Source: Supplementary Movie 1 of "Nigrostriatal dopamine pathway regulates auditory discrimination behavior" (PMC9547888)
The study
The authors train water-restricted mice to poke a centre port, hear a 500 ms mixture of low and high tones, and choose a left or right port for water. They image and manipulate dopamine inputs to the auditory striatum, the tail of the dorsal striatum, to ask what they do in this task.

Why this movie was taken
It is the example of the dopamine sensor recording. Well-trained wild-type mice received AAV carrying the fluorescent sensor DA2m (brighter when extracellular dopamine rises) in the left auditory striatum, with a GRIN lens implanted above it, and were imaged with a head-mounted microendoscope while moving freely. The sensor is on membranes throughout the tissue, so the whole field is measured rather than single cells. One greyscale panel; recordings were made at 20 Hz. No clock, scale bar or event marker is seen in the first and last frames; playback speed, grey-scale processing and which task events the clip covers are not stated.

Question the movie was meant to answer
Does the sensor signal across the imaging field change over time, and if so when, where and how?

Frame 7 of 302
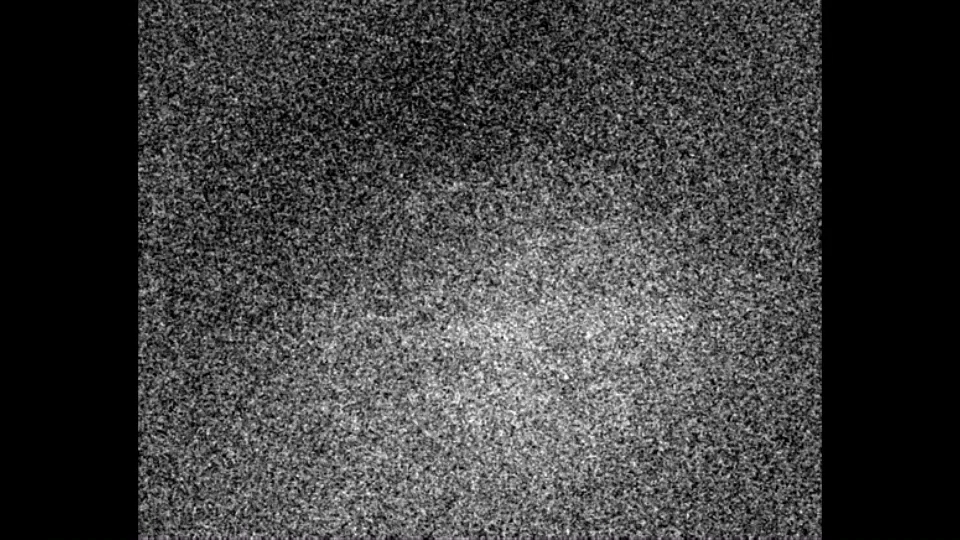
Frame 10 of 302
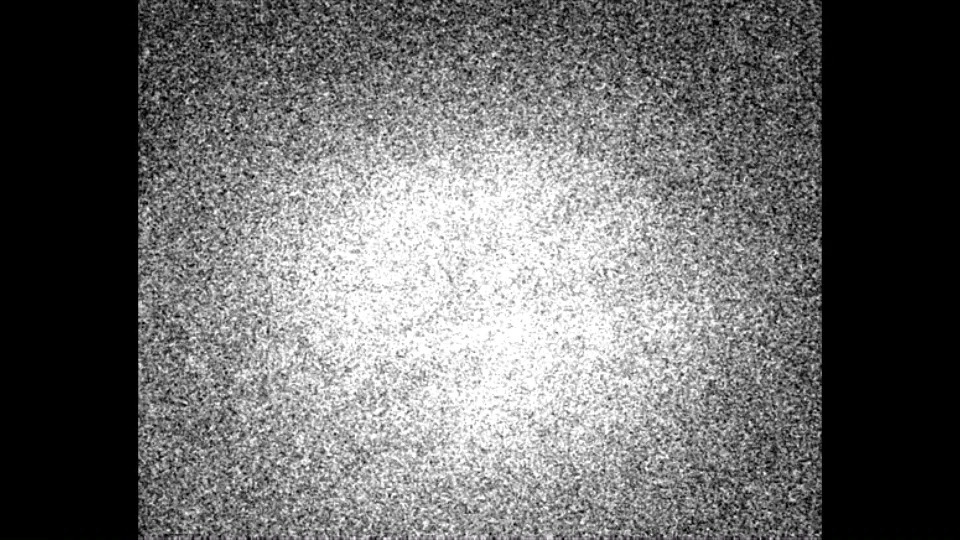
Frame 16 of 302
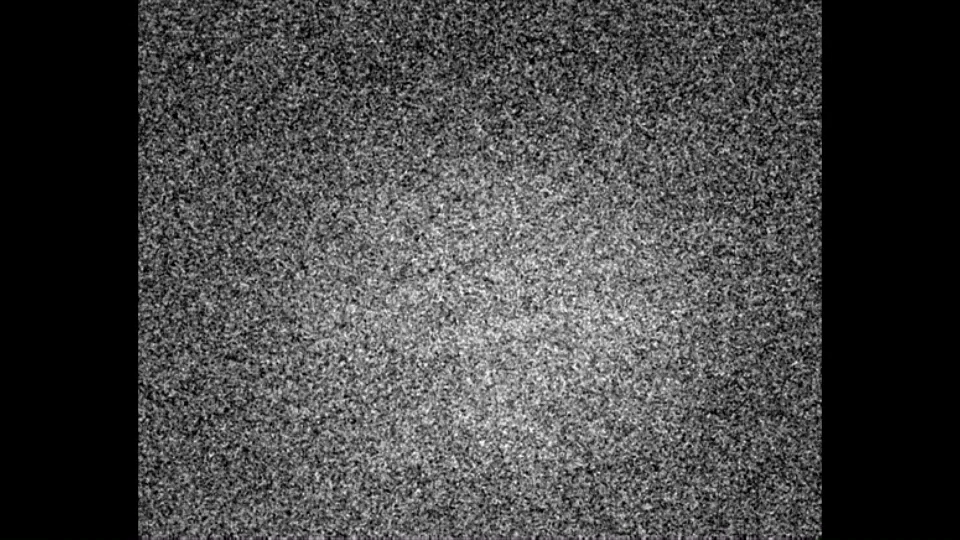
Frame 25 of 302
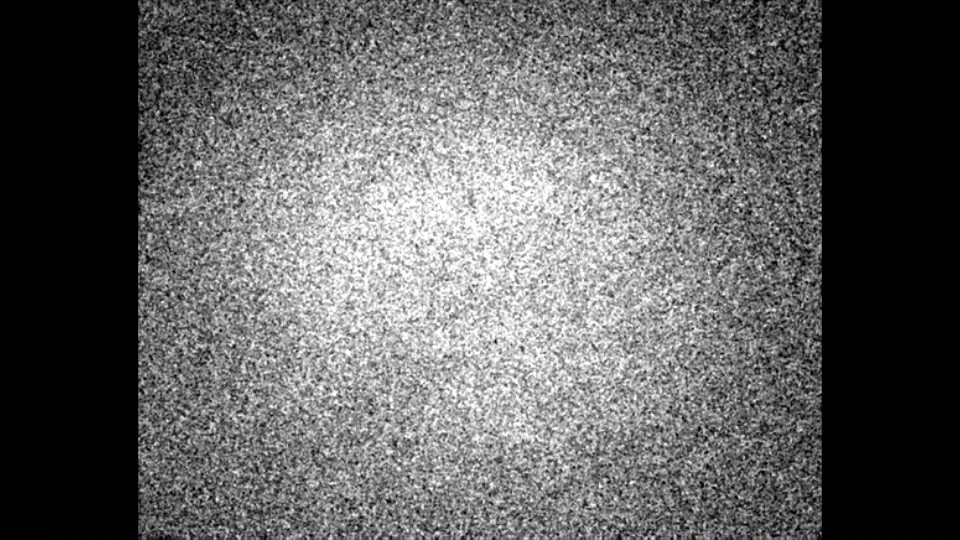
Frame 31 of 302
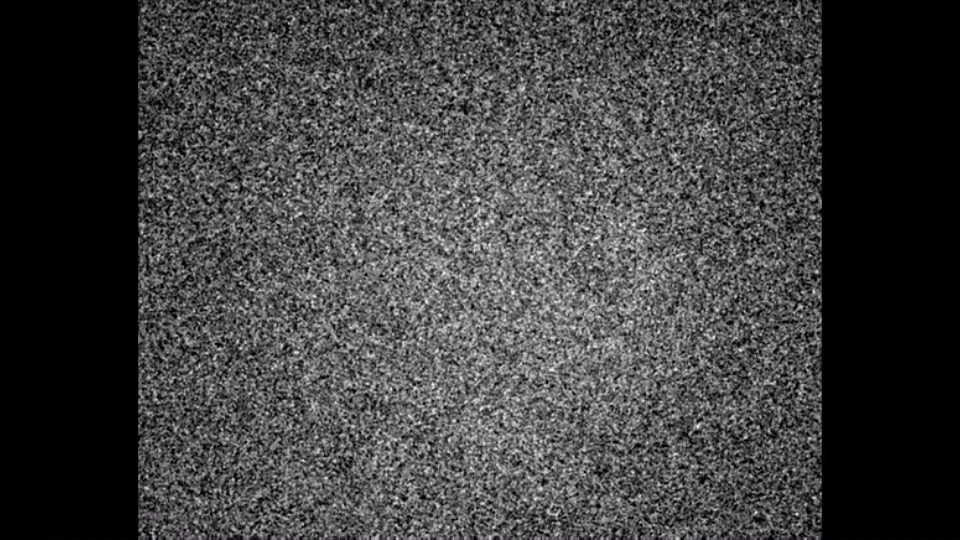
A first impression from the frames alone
Surges may fall into two spatial classes: larger ones starting from the lower-right side and smaller ones centred on the upper-left side. Seen: the bright surges one, four and six are preceded by signal weighted to the lower-right side (7, 121-124, 215) and later fill the centre. Surges three, five and seven peak lower (78, 198, 292), and their early or peak signal is weighted to the upper-left (76, 192-196, 283-285). Surge two is bright and upper-weighted by 25, but starts from a lower-right residue (18). The notes describe individual leads but not this link between leading side and size. Inference: two groups of dopamine axons, or two behavioural events such as opposite choices or cue versus reward, could recruit the territories in different order. Seven events are few, so chance or starting level could produce it.

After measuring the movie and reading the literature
Two uneven dopamine patches; surge classes unproven
In one 10-second film of a dopamine sensor in the mouse auditory striatum, the two sides of a roughly half-millimetre field do not always brighten together, but seven surges are too few to show that the leading side goes with the size of the surge.

The claim is that dopamine surges here come in two spatial kinds, and that those starting from the lower-right grow larger. The tests that would settle it cannot be run: the paper supplies one clip, no event times, no raw background and no GFP movie. The size test that can be run mostly fails. In 24 analysis variants the seven-surge link to peak has a circular-shift p below 0.05 once, and the link to rise once.

What is seen is narrower. The clip is about 10 s long, after removing duplicated frames, and one field-wide pattern holds 91% of its block-averaged variance. On top of it, at matched brightness the lower-right is ahead at the onset of 4 of 7 surges (1, 2, 4, 6; the last weakly) and not in the other 3. Two interleaved halves of the pixels agree (r 0.997), so it is not noise. It is not image shift, since a synthetic shift is recovered and the film shows almost none. Some of the impression is display: the upper-left has higher gain and is clipped to black in troughs. Illumination moving over the tissue is not excluded: the dipole resembles the gradient of the bright dome, though the boundary fits poorly.

The reader's sorting by peak is exact: 133-150 for the four, 101-106 for the three. By rise it is not: surges 2, 5, 6 and 7 all rise by 66-67. Adding minor peaks after the fact strengthens the link but makes it graded. Surges 1 and 2 share one decaying state.

Upper-left leading is poorly supported. It is clear in 1 of 3 small surges; surge 5 has no lead and surge 7 depends on threshold. In surges 5 and 7 the upper-left weighting is a narrow inner crescent, while the broad upper-left pattern appears at the peaks of large surges 2 and 6. The crescent comes with sharper texture across the field, even where coarse brightness is unchanged, so focus or depth may explain it.

The paper treats the field as one region and, in all text, legends and the figure seen, does not report sub-field patterns; supplementary images could not be opened. The nearest opened paper shows striatal acetylcholine waves and cites dopamine waves. Tail dopamine follows contralateral movement, so choice side is worth testing. Cause and mechanism are untested. I put the local asymmetry at about 0.55 and the two-class claim at about 0.08.

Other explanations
1. Chance or a graded link between onset asymmetry and peak. For: n = 7; 1 of 24 variants below 0.05 for peak and 1 of 24 for rise; surges 1 and 2 share one slowly decaying LR state, so fewer than 7 independent events. Against: all rho positive; 10-peak set mostly below 0.05, though chosen after the fact. About 0.75 for the size link.
2. Starting level and gain. For: UL rises more (surge 2: 133 vs 76) and is clipped in troughs (70% near-zero pixels at frame 112), so LR looks ahead whenever the field is dim. Against: LR excess survives brightness and clip correction in surges 1, 2, 4 clearly, 6 weakly. Explains part of the impression.
3. Moving illumination or vignetting, including rigid registration over-correcting it (registration used). For: dome-gradient resemblance. Against: boundary as steep as or steeper than the dome fit and misplaced by it. Not excluded without raw F0; about 0.35.
4. Focus or depth change for the crescent. For: fine texture is raised in the whole field at 192-198 and 283-292 (+0.73, +0.59 sd), also in the lower region (+0.64, +0.39) where coarse brightness is unchanged. Against: coarse increase is confined to the crescent. About 0.55 for that pattern.
5. Blood volume. Against: LR-only to whole-field switch within about 0.1-0.2 s, faster than usual haemodynamics (established knowledge). About 0.05.

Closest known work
Nearest: PMC10611775 (opened, passages): acetylcholine release waves in mouse dorsal striatum, citing earlier dopamine waves whose direction differs by task context. Same: uneven onset across a field, direction varying by event. Differs: acetylcholine imaged in vivo, dorsal striatum not tail, 3 mm window or 1 mm lens, no size classes. Left as new: only an unreplicated sub-field asymmetry of a dopamine sensor within about half a millimetre of the tail.
PMC12310545 (opened, passages): tail dopamine by photometry in an auditory choice task follows contralateral movement; no spatial resolution. 
PMC13494727 (opened, passages): rat tail striatum has medial, intermediate and lateral divisions with different receptor expression and physiology; no release imaging. 
PMC5271609 (opened by keyword, only a reference matched; abstract): tail vs ventral striatum, between regions. 
PMC8387116 (opened, no match; abstract): dorsal striatal dopamine axons encode contralateral stimuli and choices. 
PMC12871720 (abstract only): fibre-array map, much coarser.

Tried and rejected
Whole-image motion: rejected with synthetic positive control. Lens-rim and corner brightness as illumination test: indecisive. UL weighting as mirror of LR lead: rejected for surges 5 and 7. Size classes by rise: not supported. Lag as predictor of peak: rho -0.38 (half-rise) and 0.10 (quarter-rise), p 0.28 and 0.78. Crescent strength vs peak: rho -0.75, nominal p 0.052; vs rise -0.43, p 0.34. Peak-time asymmetry vs peak: rho 0.0. Pixel noise: rejected, split-half r 0.997.

